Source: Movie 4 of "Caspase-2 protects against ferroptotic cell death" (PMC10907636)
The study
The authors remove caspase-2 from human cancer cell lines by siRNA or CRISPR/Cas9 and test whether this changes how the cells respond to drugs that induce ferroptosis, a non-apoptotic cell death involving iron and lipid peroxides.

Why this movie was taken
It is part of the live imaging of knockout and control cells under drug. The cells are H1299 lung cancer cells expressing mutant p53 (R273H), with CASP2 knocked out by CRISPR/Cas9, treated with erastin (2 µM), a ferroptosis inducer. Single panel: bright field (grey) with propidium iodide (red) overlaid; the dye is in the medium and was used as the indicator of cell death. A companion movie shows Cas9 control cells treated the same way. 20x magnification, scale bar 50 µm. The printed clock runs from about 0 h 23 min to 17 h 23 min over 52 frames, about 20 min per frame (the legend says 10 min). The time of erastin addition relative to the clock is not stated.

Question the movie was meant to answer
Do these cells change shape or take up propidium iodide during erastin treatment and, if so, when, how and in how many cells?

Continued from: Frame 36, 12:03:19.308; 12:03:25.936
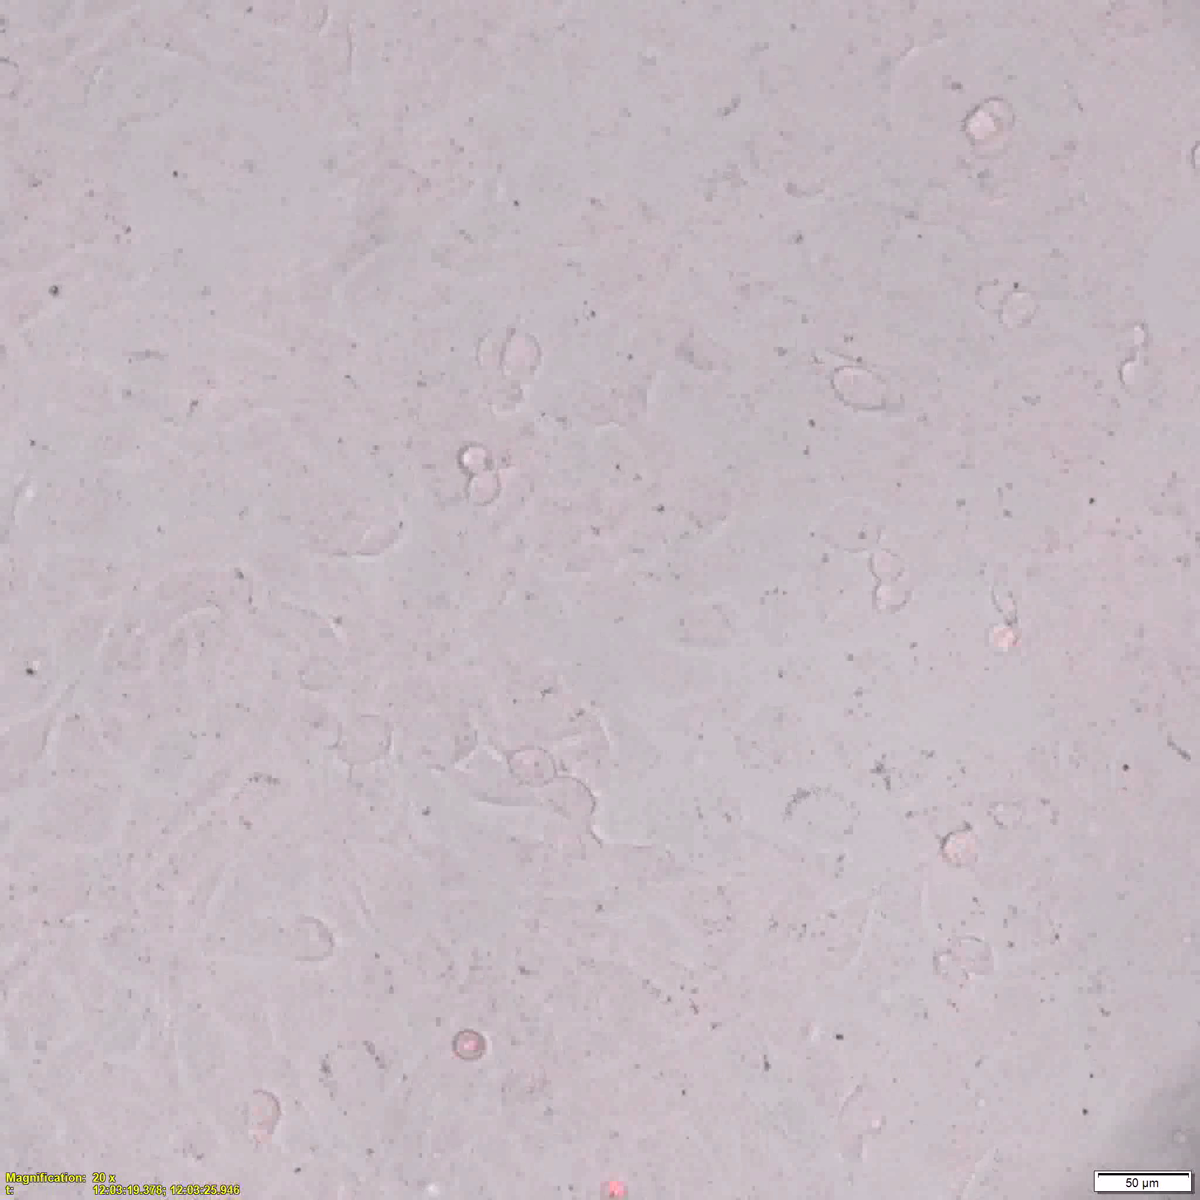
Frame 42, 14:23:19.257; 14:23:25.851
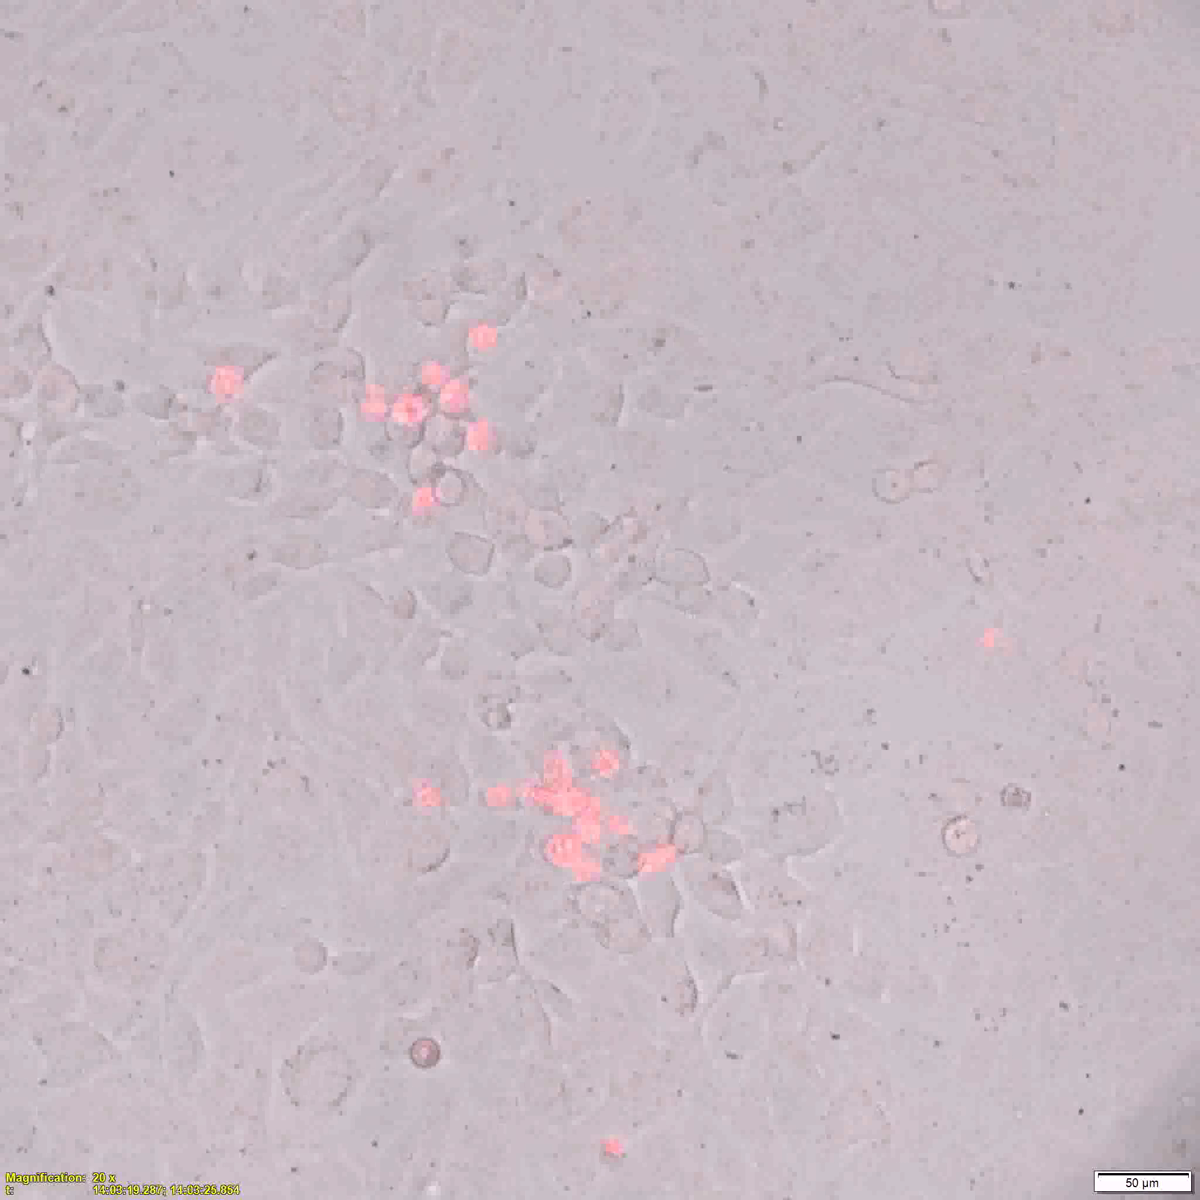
The caspase-2 knockout cells have begun to die in clusters, turning isolated losses into two spreading foci. The two central cells that had drawn in were the start of one: the first stained strongly with propidium iodide within about 40 min, so early injury now fits better than pre-mitotic rounding. Its neighbours rounded, then stained one after another, leaving a merged group of roughly ten. A second focus arose around the recently divided pair left of centre, where cells contracted into a granular, refractile cluster and about eight then stained. Far from both, the small tinted cell on the right has probably stained too, so single deaths also occur.

Contraction generally precedes staining by roughly 20 to 60 min, and shrunken, unstained cells now surround and link the foci while much of the outer sheet stays flat. New deaths lie mostly within about 35 µm of an earlier one. This suggests a signal passing between neighbours, as in ferroptotic waves described elsewhere (PMC11639682), although shared local vulnerability could also cluster deaths. Erastin-driven lipid peroxidation is the likely cause, but propidium iodide shows only rupture.

The small lower-left sphere never brightened comparably, so my earlier inference that it was leaky is weaker.

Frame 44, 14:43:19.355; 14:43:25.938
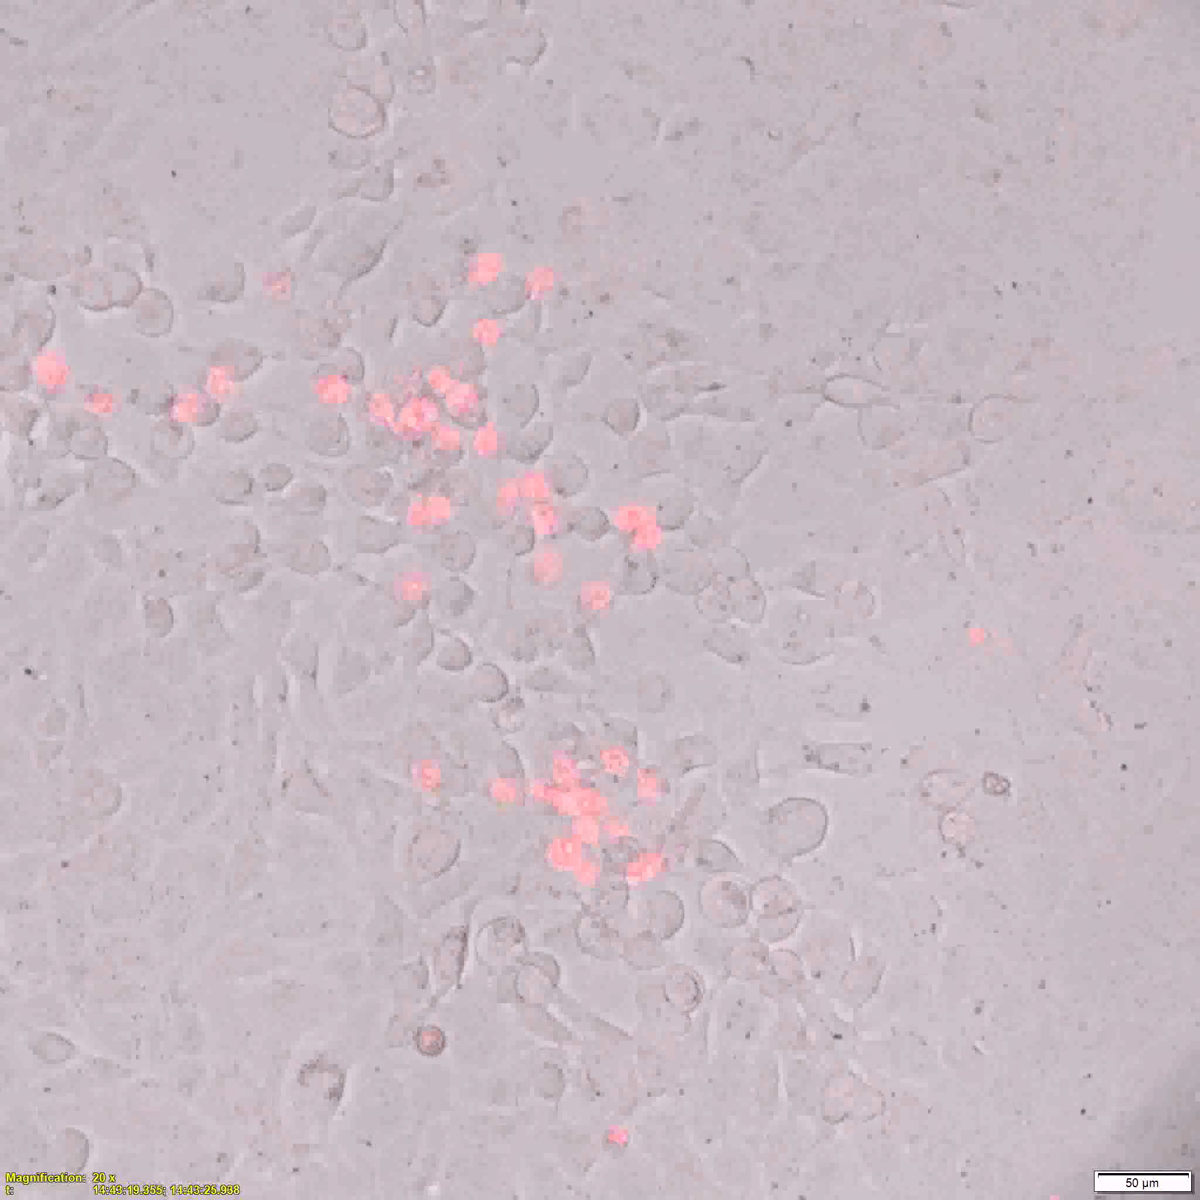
Membrane rupture is now spreading quickly through the caspase-2 knockout cells, but unevenly. Over about 40 min on the printed clock, strongly propidium iodide-positive cells in the upper focus rose from about eight to 25, extending toward the left edge and the lower focus. Several cells that stained were already rounded or granular, supporting the contraction-then-rupture order.

The lower focus gained only one or two stained cells, yet many neighbours toward the lower right have rounded and one has become a pale, balloon-like body. Rounding has also reached the top and left margins, so loss of cell shape runs ahead of membrane failure, while much of the right side remains flat.

This outward recruitment fits a ferroptotic signal passing between neighbours, probably involving lipid peroxidation. However, unstained cells sit among stained ones, so local differences in resistance probably matter too. The granule-ringed flat cell at lower left has contracted again; its earlier recovery makes its fate uncertain.

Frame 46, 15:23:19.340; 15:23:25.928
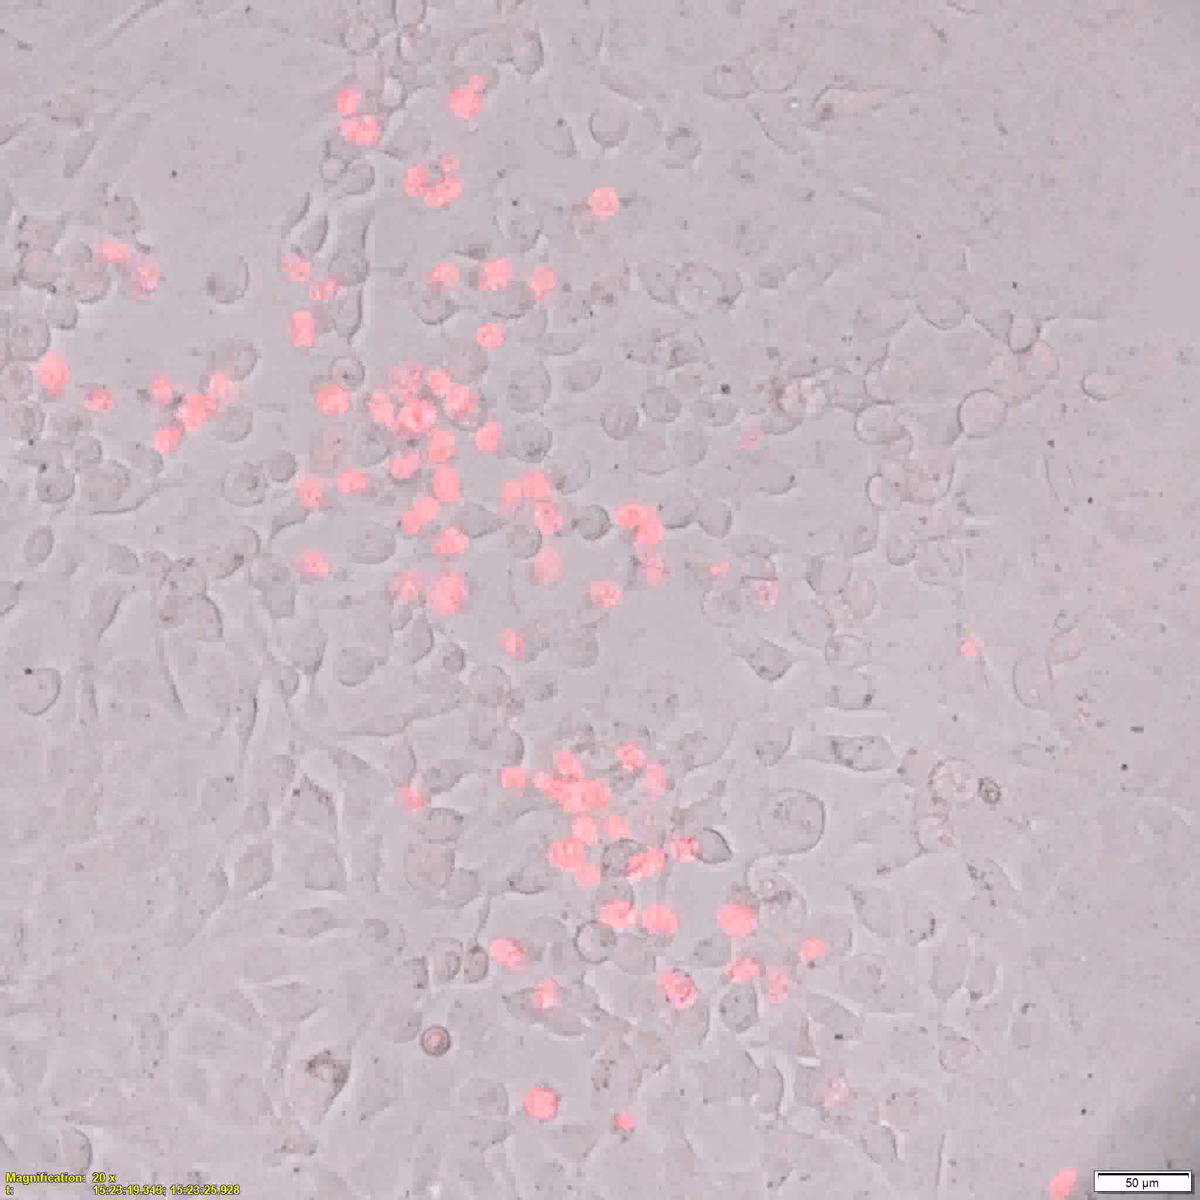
Membrane rupture is overtaking cells that had already lost their shape. In 40 min, strongly propidium iodide-positive cells roughly doubled from about 35 to 75, and those already stained have stayed stained. Rounded cells on the lower right flank of the lower focus ruptured steadily, about half in each 20 min. Those near the top margin showed faint, speckled dye first, then stained strongly in the next 20. The upper edge of staining therefore stood still for 20 min and then jumped by some 90 µm. Read as one front, that is about 4 to 5 µm/min, close to the 5.5 µm/min of published ferroptotic waves (PMC11639682). However, many cells in between stayed unstained, so neighbours failing on similar schedules could look the same.

Contraction still leads: many cells on the previously flat right side have now rounded or ballooned, and the left sheet is pulling into spindles with gaps. Shape loss does not set a fixed countdown, though. The balloon-like cell beside the lower focus and many rounded cells between the foci remain unstained, as does the contracted granule-ringed cell. These survivors may have more glutathione or better membrane repair.

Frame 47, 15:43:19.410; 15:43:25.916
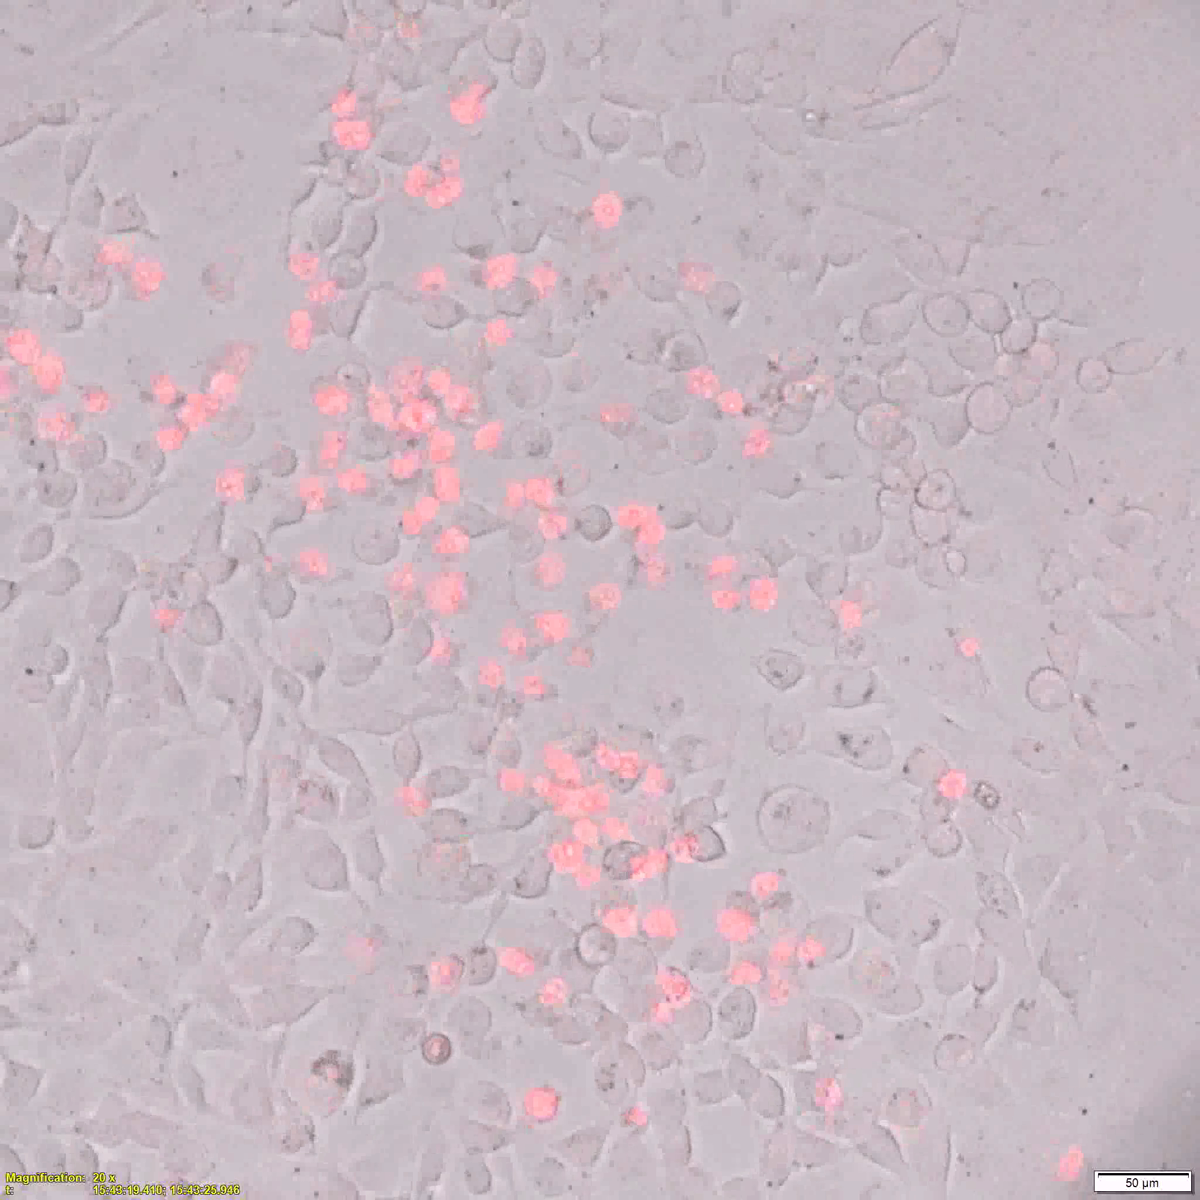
Membrane rupture keeps pace, claiming roughly 20 to 25 more caspase-2 knockout cells in 20 min, for close to 100 strongly propidium iodide-positive cells. That rate is similar to the previous interval's, so recruitment continues without clear acceleration. Several rounded cells between the two foci have stained, nearly joining them, while others failed along the right flank of the upper focus and at the left edge. A separate rounded cell near the right-hand dark granule body also stained, so death is not advancing as one continuous front.

Some cells that held faint dye last time are now bright, supporting a short progression from limited entry to strong nuclear staining. Peroxidation spreading between neighbours remains plausible, but the scattered losses also suit cells reaching their own limits at different times.

Rounding has progressed on the right, where many swollen-looking cells still exclude strong dye. The balloon-like cell beside the lower focus and a dark round cell within the upper one also hold out. The granule-ringed cell is now rounder, with only faint tint, so its fate stays open.

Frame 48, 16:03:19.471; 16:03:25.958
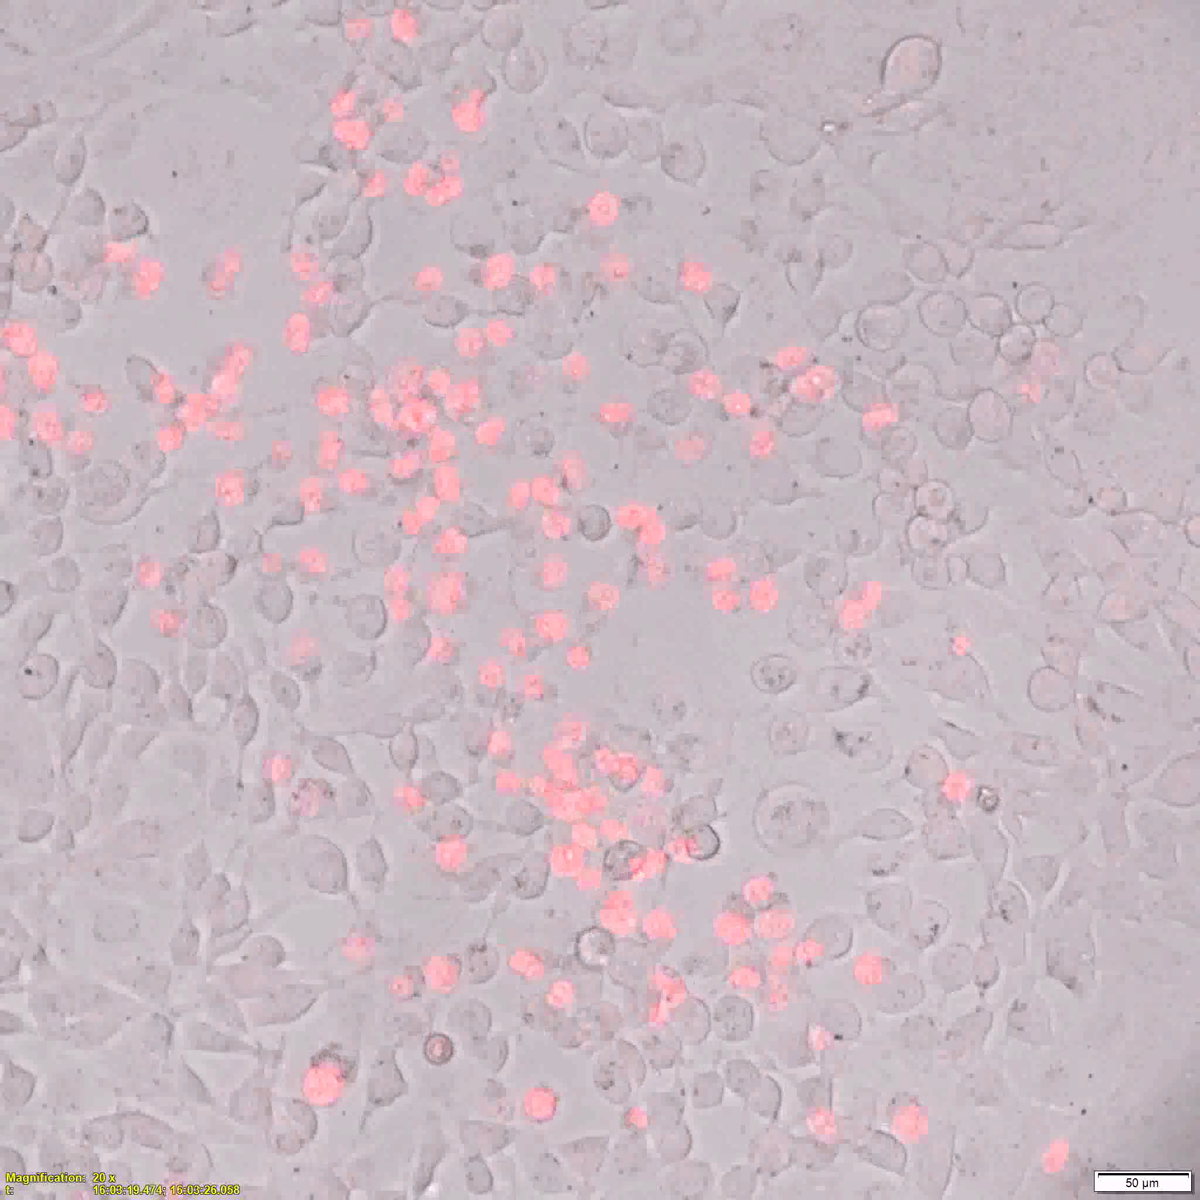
Membrane rupture has now reached the granule-ringed cell at lower left. Its nucleus stains strongly with propidium iodide beside the displaced granules, about 80 min after its latest contraction. An earlier collapse, whether a contraction or an untidy division, was survived and this one was not, so contraction alone does not commit a cell to death.

Roughly 30 to 35 more caspase-2 knockout cells stained in these 20 min, for about 120 to 135 in all, so the pace has quickened somewhat. The new deaths are widespread: some fill gaps around both foci, while others lie at the top margin, the left flank and the lower right. That is not a single advancing front. Even so, half of them lie within about 30 µm of an already stained cell, closer than a random order of death would place them. Local spread, or patches of similarly weakened cells, therefore probably still matters alongside each cell's own peroxide limit.

Several faintly tinted cells became bright, but one at lower left remains pale, so dye entry varies in speed. A spindle at upper right has ballooned without staining, probably through failing volume control. The large balloon-like cell and the dark round cell still exclude strong dye.

